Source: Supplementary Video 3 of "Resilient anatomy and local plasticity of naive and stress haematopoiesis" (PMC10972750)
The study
The authors develop antibody stains to image the steps of blood cell production in mouse bone marrow, and map where stem cells, progenitors and their offspring lie, normally and after stress. They also film sorted cells in culture, outside the marrow.

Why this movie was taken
It is one of a set of live recordings of different progenitor types around cell division. This one is titled as a multipotent progenitor (MPP), sorted as Lin−CD117+Sca1+CD48+; the caption text also says "HSC", but the markers match the paper's MPP definition. Cells were sorted from mouse bone marrow, plated in 18-well microplates in liquid medium with thrombopoietin and stem cell factor, and imaged on a widefield microscope every 15 min. No fluorescent marker is described; the green dots are probably tracking spots (not stated). The drawn lines are trajectories of the daughter cells, coloured by time (blue early, red late), and are overlaid from the first frame. Single panel. The printed clock runs from 0 to about 5 h. Scale bar 50 µm.

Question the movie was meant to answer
Where are the daughter cells relative to each other over time after a division in culture?

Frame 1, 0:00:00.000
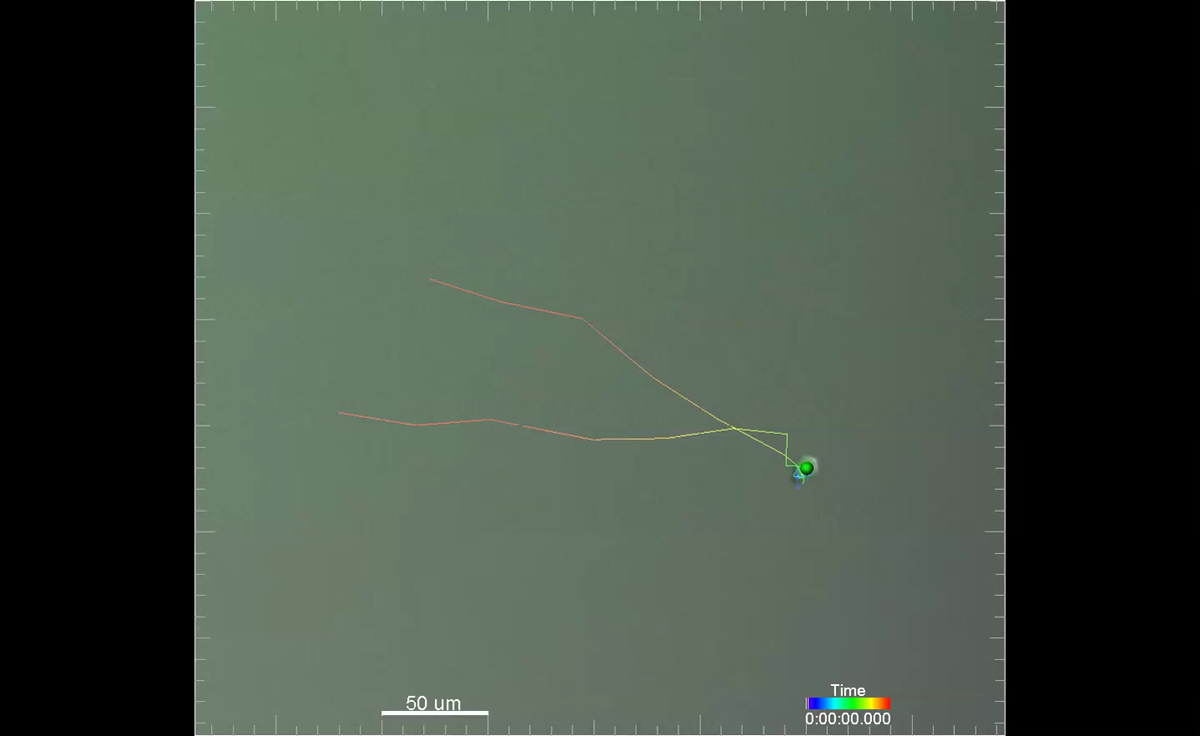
The subject is a multipotent progenitor, a blood-forming cell downstream of the stem cell that normally divides often and supplies several lineages. Its sorting markers fit that identity: no lineage markers, CD117 (the stem cell factor receptor, Kit), Sca1 and CD48. In culture, stem cell factor acts through Kit and thrombopoietin through Mpl to support survival and division. The marrow's stroma, vessels and dense neighbours are absent, so the movie asks whether sister cells stay together or part after division when the niche does not hold or guide them.

At time zero the progenitor sits alone, a compact body roughly 10 µm across, with no other cell evident nearby. Besides transmitted-light relief, its body shows a faint signal in one channel, so it probably carries a fluorescent label that is not named here and reports no known process. The single spot over it is probably a tracking mark and hides much of it, so I cannot tell whether it is in interphase or already rounded for mitosis. No second daughter is distinguishable yet.

The tracks, drawn in advance, forecast a long stay near this site, then two departures in broadly the same direction, ending about 75 µm apart. Crawling could produce such paths, but so could medium flow carrying loosely attached cells, and their shared direction keeps drift in play.

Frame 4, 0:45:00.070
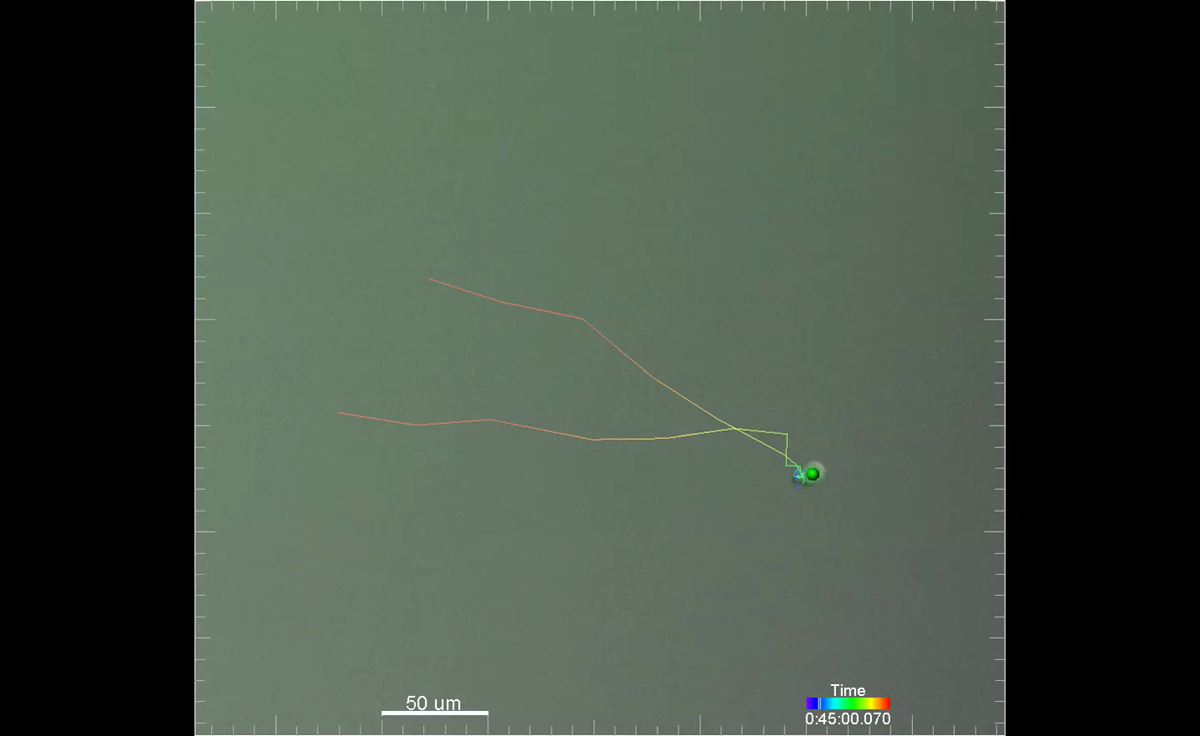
The progenitor is still a single cell and is wandering locally rather than travelling. It shifts about 6 to 10 µm between successive 15-minute recordings, roughly one cell width or less, and changes heading each time, so after 45 minutes it lies only about 4 µm from its start. Steady medium flow should have carried it one way, so constant drift does not explain this phase. Weak, unpolarised crawling would, probably through short-lived actin protrusions on a surface that offers little grip and no obvious directional cue. Passive jostling of a loosely attached cell, or stage error with no fixed neighbour to check against, could also contribute.

Its outline is somewhat elongated at 30 minutes and rounder at 45, which fits a cell that extends and then retracts. Rounding also precedes mitosis, but one frame under a tracking mark cannot establish that. No furrow or second body is visible, so the sister question has not yet begun.

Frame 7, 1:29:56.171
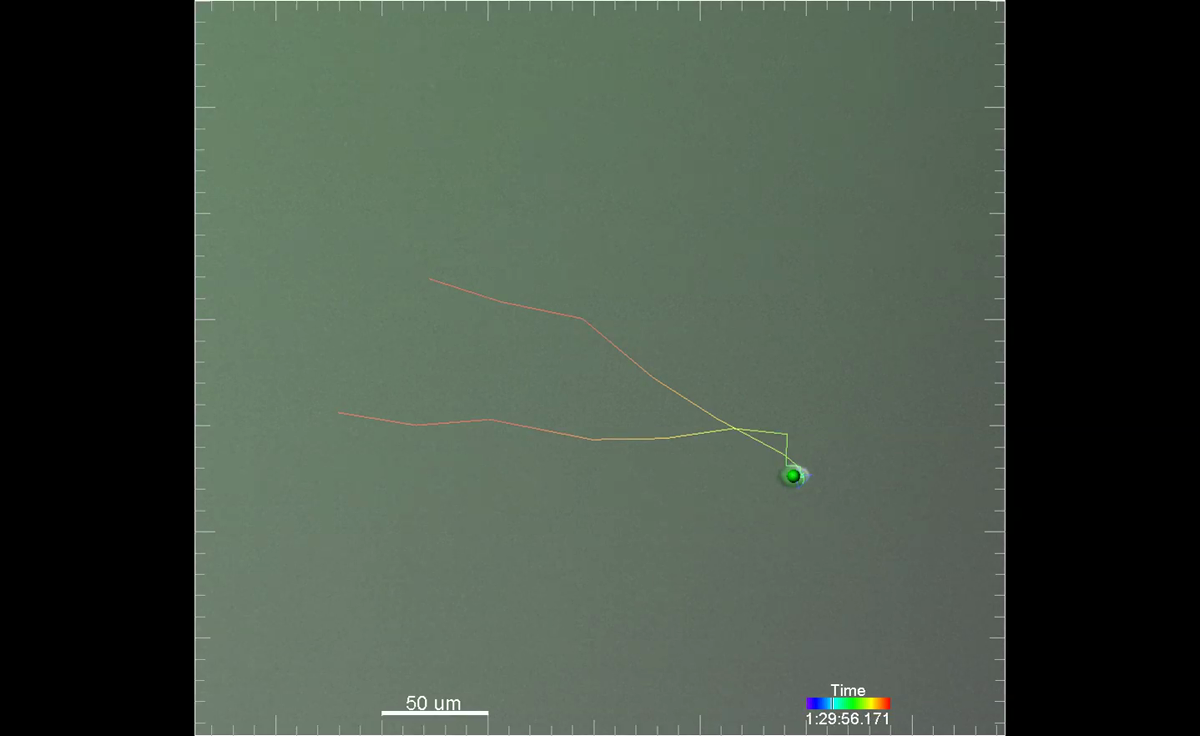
The progenitor remains one undivided cell, still probing its surroundings without committing to a direction. It shifts about 8 µm back across its earlier position by 1 hour, then about 5 µm one way and about 3 to 5 µm nearly back again, ending only about 9 µm from where it was at 45 minutes. Such reversals suggest that no stable front and rear persists from one recording to the next, although the tracking mark sits off the cell's centre, so some of each small step may be placement error.

The cell's shape adds only weak evidence of activity. It looks mildly elongated, roughly 13 by 10 µm, at both 1:15 and 1:30, and its long axis seems to turn between them, but the mark and drawn tracks cover much of its edge. Actin-driven extension and myosin-driven contraction could produce such a change, which would fit active crawling; passive jostling that merely turns the cell is not excluded. Anaphase elongation could look similar, but I see no furrow and only one body is marked, so division is not established.

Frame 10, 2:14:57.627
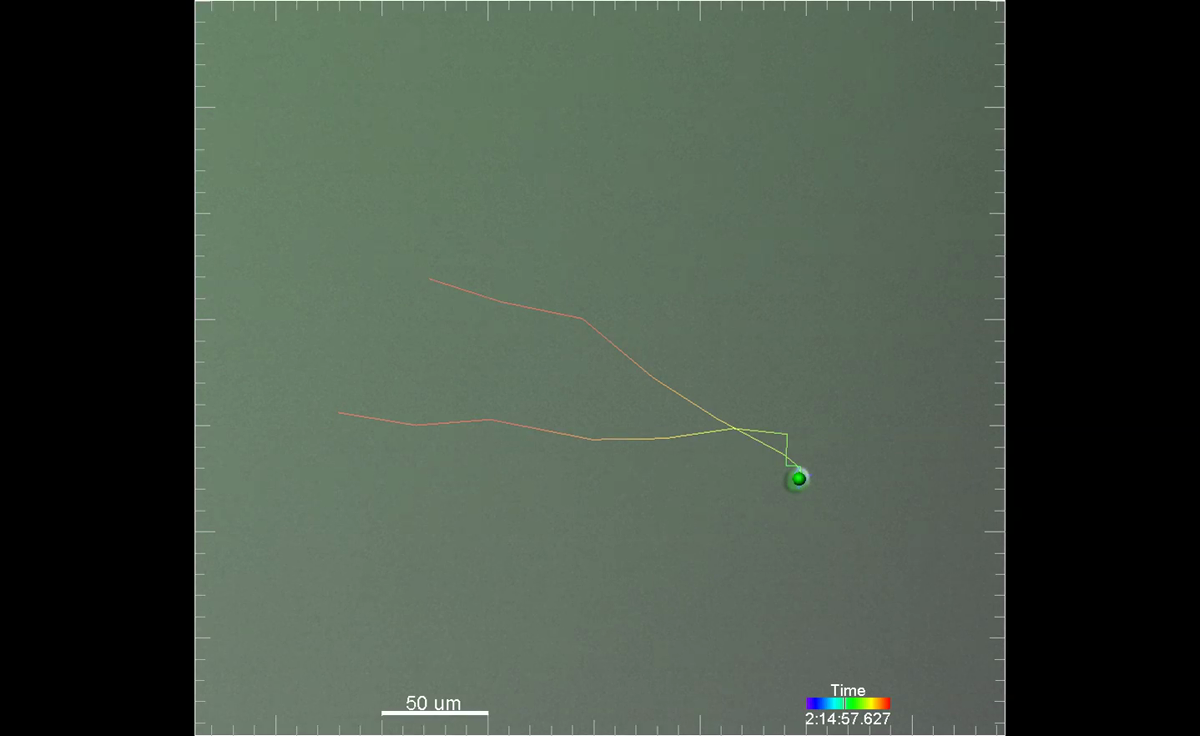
The progenitor is still one cell, and it is wandering less. Its 15-minute displacements are now about 2.5 to 5 µm, against 5 to 10 µm in most earlier steps, and it ends about 3 µm from where it was at 1:30. The slowing is gradual, and steps this small are close to the tracking error, so I would not call it a stop.

The cell still looks somewhat stretched at 2:00 but is nearer to round by 2:15, about 12 µm across with no clear leading or trailing end. Because its visible area is about the same as in the elongated state, it has probably pulled in its extensions rather than swollen.

Quieter movement with rounding is what an adherent cell entering mitosis would show as it loosens its grip and its actomyosin cortex stiffens (described in other animal cells, PMC3763371, PMC10104879). It also looked rounder at 0:45 without dividing, so a pause between crawling bouts explains this equally well. The pre-drawn tracks part close to this site, which hints that division is near, but I see no furrow or second body yet.

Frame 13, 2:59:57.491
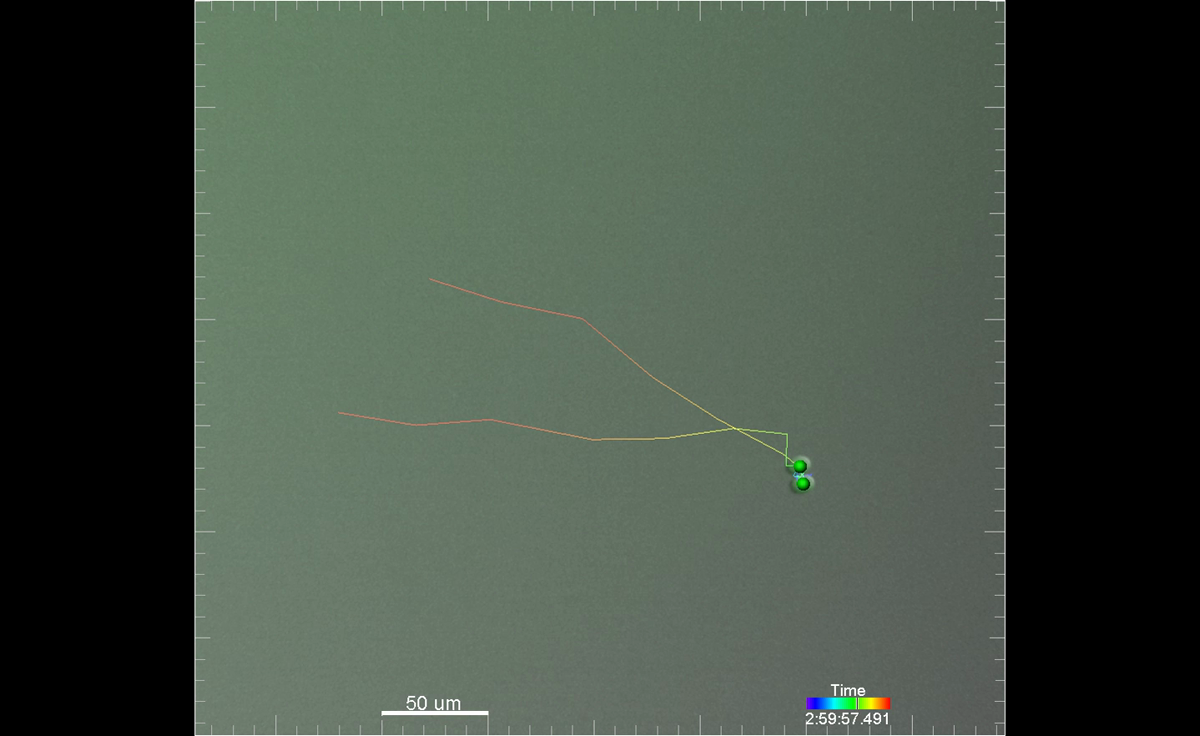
The progenitor has divided, leaving two daughters side by side by 3:00. It stayed a single, fairly round cell at 2:30 and 2:45, shifting only about 2 µm each time, so the quiet rounding noted at 2:15 now looks more like mitotic entry than a pause in crawling. Chromosome separation and furrowing probably both fell within the last 15 minutes, when an actomyosin ring would have pinched the cell between its separating chromosomes; the furrow itself was not caught.

The daughters flank the mother's last position, with centres about 8 to 9 µm apart, as expected if she split in place. Each is about 9 to 10 µm across against her 11 to 12, close to an equal halving of volume, though equal size says nothing about equal fate.

The sisters still appear to touch or nearly touch. A midbody bridge may still join them, but it could not be resolved here. They have not yet dispersed.

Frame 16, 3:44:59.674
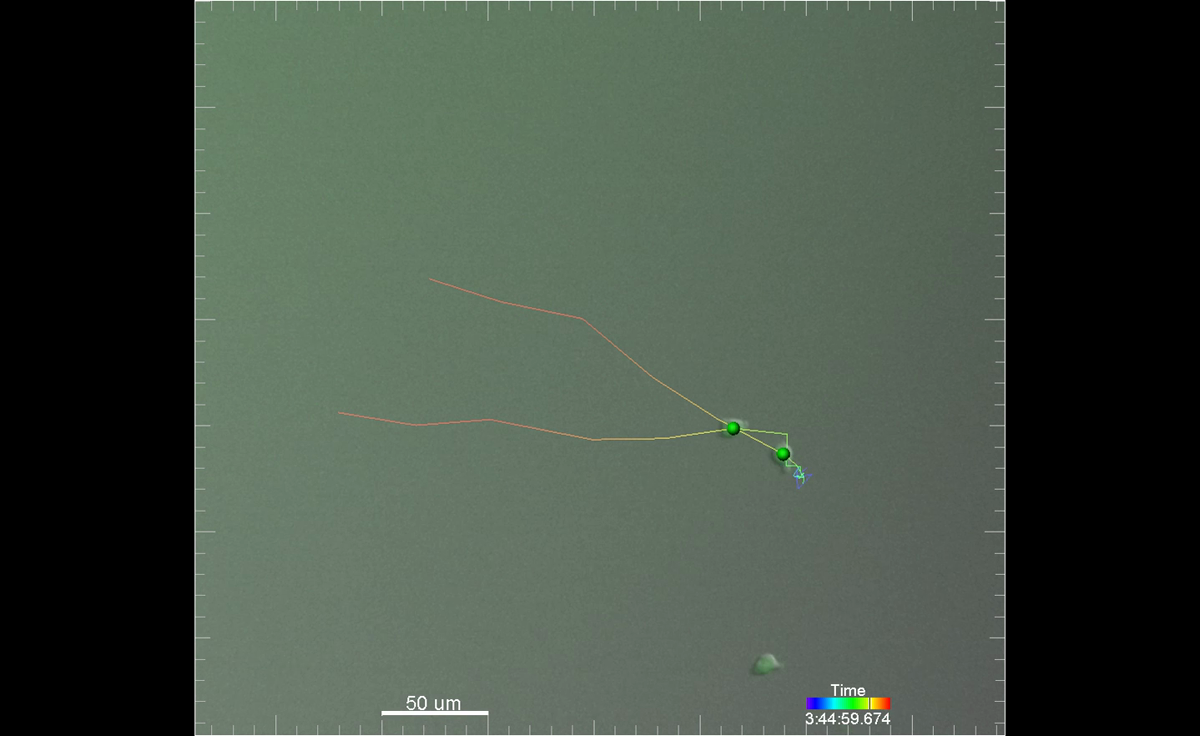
The sisters have stopped being neighbours and are separating, because one is leaving faster than the other. They stay paired at 3:15, turned about their contact with centres about 10 µm apart; the gap then grows to about 15 µm by 3:30 and 26 µm by 3:45, more than two cell widths. One sister moves about 15 µm and then 25 µm, turning through nearly a right angle between the two steps, while the other follows at about 7 to 8 µm per step. At 3:30 the leader is elongated back toward its sister, probably a trailing end and perhaps a remnant of their bridge, though no tether is resolved. Regained adhesion and actin-driven polarity after mitosis could explain this.

A third cell, not tracked, is clearly inside the field at 3:30 and travels roughly 50 µm by 3:45 in broadly the same direction as the leader. It carries the same body signal as the sisters, so it is probably another cell of the sorted culture. The common direction revives medium flow as an explanation. Yet the leader's turn and the unequal steps do not fit stage shift alone or one steady current, though flow moving loosely attached cells by different amounts is not excluded. The newcomer's tapered shape suits crawling. Neither unequal speed nor separation demonstrates different fates.

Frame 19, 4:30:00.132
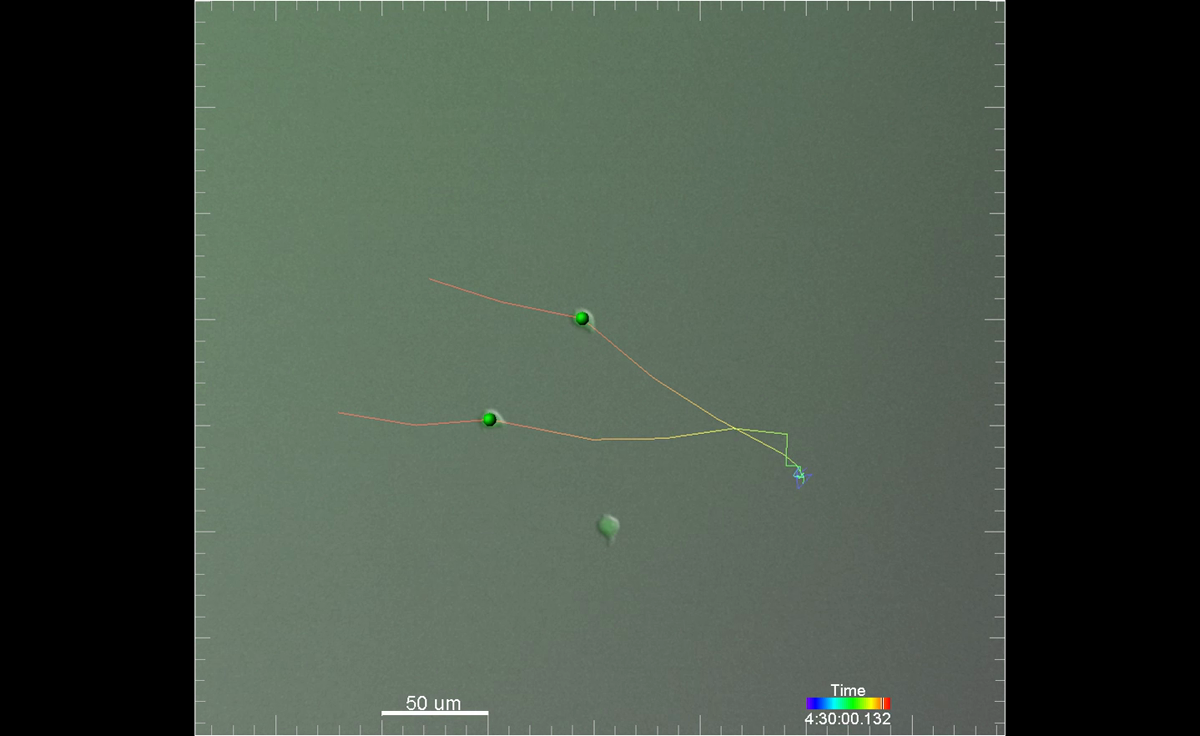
Both sisters are now travelling quickly, and they are separating because their routes diverge rather than because one is left behind. Their gap holds at about 26 µm until 4:00, then widens to about 41 and 65 µm. As tracked, the trailing sister has caught up in pace: both cover about 32 to 36 µm in each of the first two 15-minute steps, then roughly 43 to 49 µm. The earlier speed difference therefore looks like a head start, not a lasting property of one daughter. Which sister is which rests on the drawn tracks, since the look-alike sisters' routes cross between 3:45 and 4:00; the gap does not depend on it.

The sisters and the untracked cell carry tails or side extensions that shift between recordings, often pointing backward. This suggests amoeboid crawling, with actin pushing the front and myosin retracting the rear. All three share a broad heading, and from 3:45 to 4:00 they advance by similar amounts along the sisters' main direction, about 31 to 37 µm. That match does not last: the third cell then advances only about 16 and 22 µm along it, while the sisters advance roughly 30 to 48 µm per step. Uniform flow or stage drift therefore cannot account for the travel by itself, though it may add to it, and a shared cue is possible. The sisters' divergence cannot be uniform drift.

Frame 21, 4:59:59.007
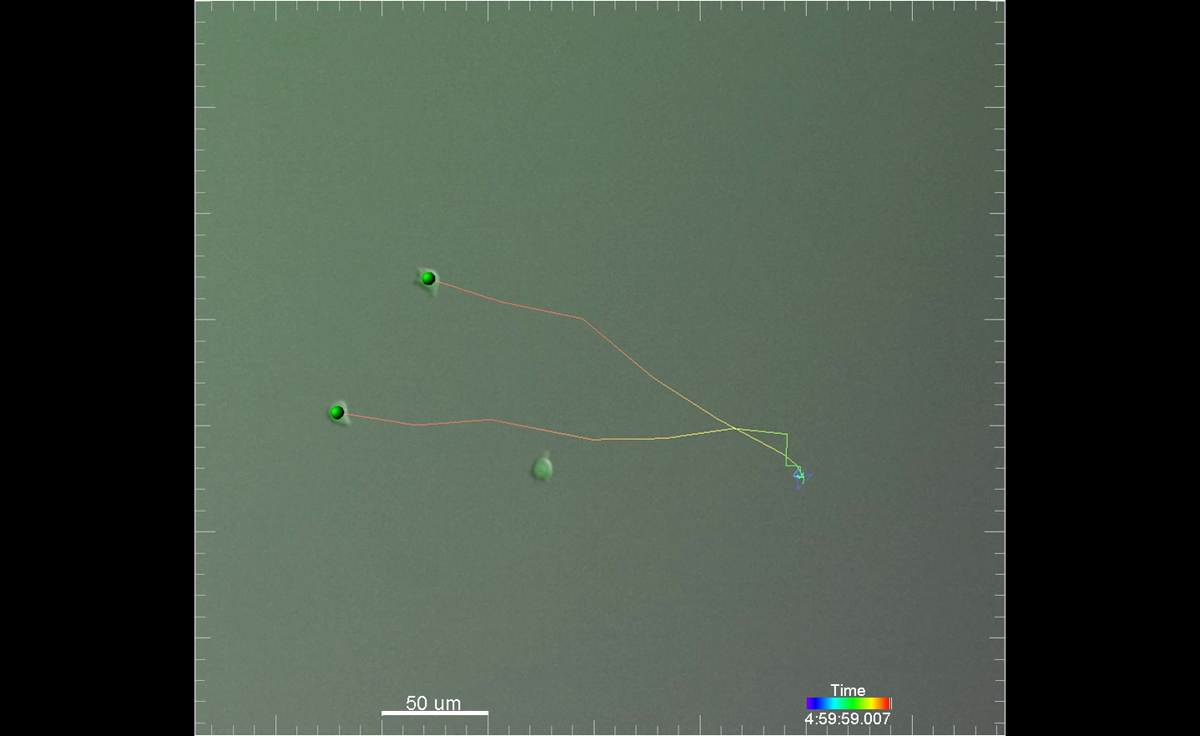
The sisters are still migrating fast, but on nearly parallel routes, so their separation is slowing. Each covers about 35 to 40 µm per 15-minute step, somewhat less than before, while their gap grows only from about 65 to 71 and then 76 µm.

The untracked cell strengthens the case for active crawling. It moves about 38 µm by 4:45, away from the tail it showed at 4:30, then only about 8 µm by 5:00 while both sisters keep going. Uniform stage drift or flow alone cannot carry the sisters yet spare this cell; local flow, temporary sticking, or crawling against some drift remain possible. All three cells keep changing shape, as expected of actin protrusion with myosin-driven rear retraction. Kit signalling is known to support both migration and adhesion of blood progenitors (PMC3202594), but is untested here.

About two hours after division, these sisters have dispersed, and nothing in this culture held them together. That is not a general property of culture: in the same study's granulocyte progenitor recording the sisters stay about 8 to 13 µm apart for some seven hours, though that culture's conditions may differ. One division cannot show that dispersal is typical of multipotent progenitors, or whether the sisters' fates differ.

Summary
A multipotent progenitor, probably supported here by stem cell factor through Kit and by thrombopoietin through Mpl, divided once, and its daughters then dispersed. Until about 1:30 it wandered locally, moving roughly 5–10 µm per 15 minutes and reversing often. This suggests weak crawling without a lasting front; its shape changes were small and partly hidden by the tracking mark. From about 2:00 to 2:45 it gradually became quieter and somewhat rounder, in hindsight consistent with mitotic entry. By 3:00 two similar-sized daughters lay side by side; the chromosomes and furrow were not seen. The cells carry an unnamed label, probably fluorescent, which reports no known process.

The sisters stayed close until 3:15. One left first, turning nearly a right angle as it went, and by 4:00 both were moving fast, reaching about 43–49 µm per step by 4:30. Changing shapes and rear tails favour amoeboid crawling, probably driven by actin at the front and myosin at the rear, which were not imaged. They finished at 5:00 about 200–220 µm from the division site. Flow or stage drift may have added to the travel, but the neighbour's different steps rule out uniform drift alone.

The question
The sisters began adjacent and ended well apart. Their centres were about 8–9 µm apart at 3:00, 10 at 3:15, 15 at 3:30, 26 at 3:45 and 4:00, 41 at 4:15, 65 at 4:30, 71 at 4:45 and 76 at 5:00. One left first, then both travelled in broadly the same direction on diverging, later nearly parallel routes. The movie answers clearly for this one division: their relative distance is unaffected by any uniform drift, and does not depend on which sister is which where the tracks cross. It answers only partly for MPPs in general, because it shows one pair for two hours, without a niche. Other recordings of the study differ: the stem cell's daughters part because one leaves while the other stays near the site, ending about 105 µm apart, and granulocyte progenitor sisters remain side by side for some seven hours. Each is a single division, and none shows whether sisters differ in fate.

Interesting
1. Movement rose from at most about 10 µm per step before division to over 30 µm afterwards. Mitotic exit might release a motile state. Low confidence: a neighbour not seen dividing was also fast, and in the stem cell recording only one daughter became fast, up to about 29 µm per step. Test: track many dividing and non-dividing cells with fixed reference beads and a cell-cycle reporter.

2. Both sisters and the neighbour shared a broad heading, and by 4:00 the later sister, as tracked, had come within about 9 µm of where the leader was at 3:45. A gradient, a deposited trail or residual flow could explain this. Low confidence. Test: include passive beads, image in flow-free chambers, and block candidate chemokine receptors such as CXCR4.

3. One sister left about 15–30 minutes earlier, although their later speeds were similar. Unequal inheritance of adhesion or polarity machinery, bridge release, or chance could cause this. Moderate confidence in the delay, low in its meaning. Test: image every minute with actin and midbody reporters, then follow both sisters' fates across many pairs.

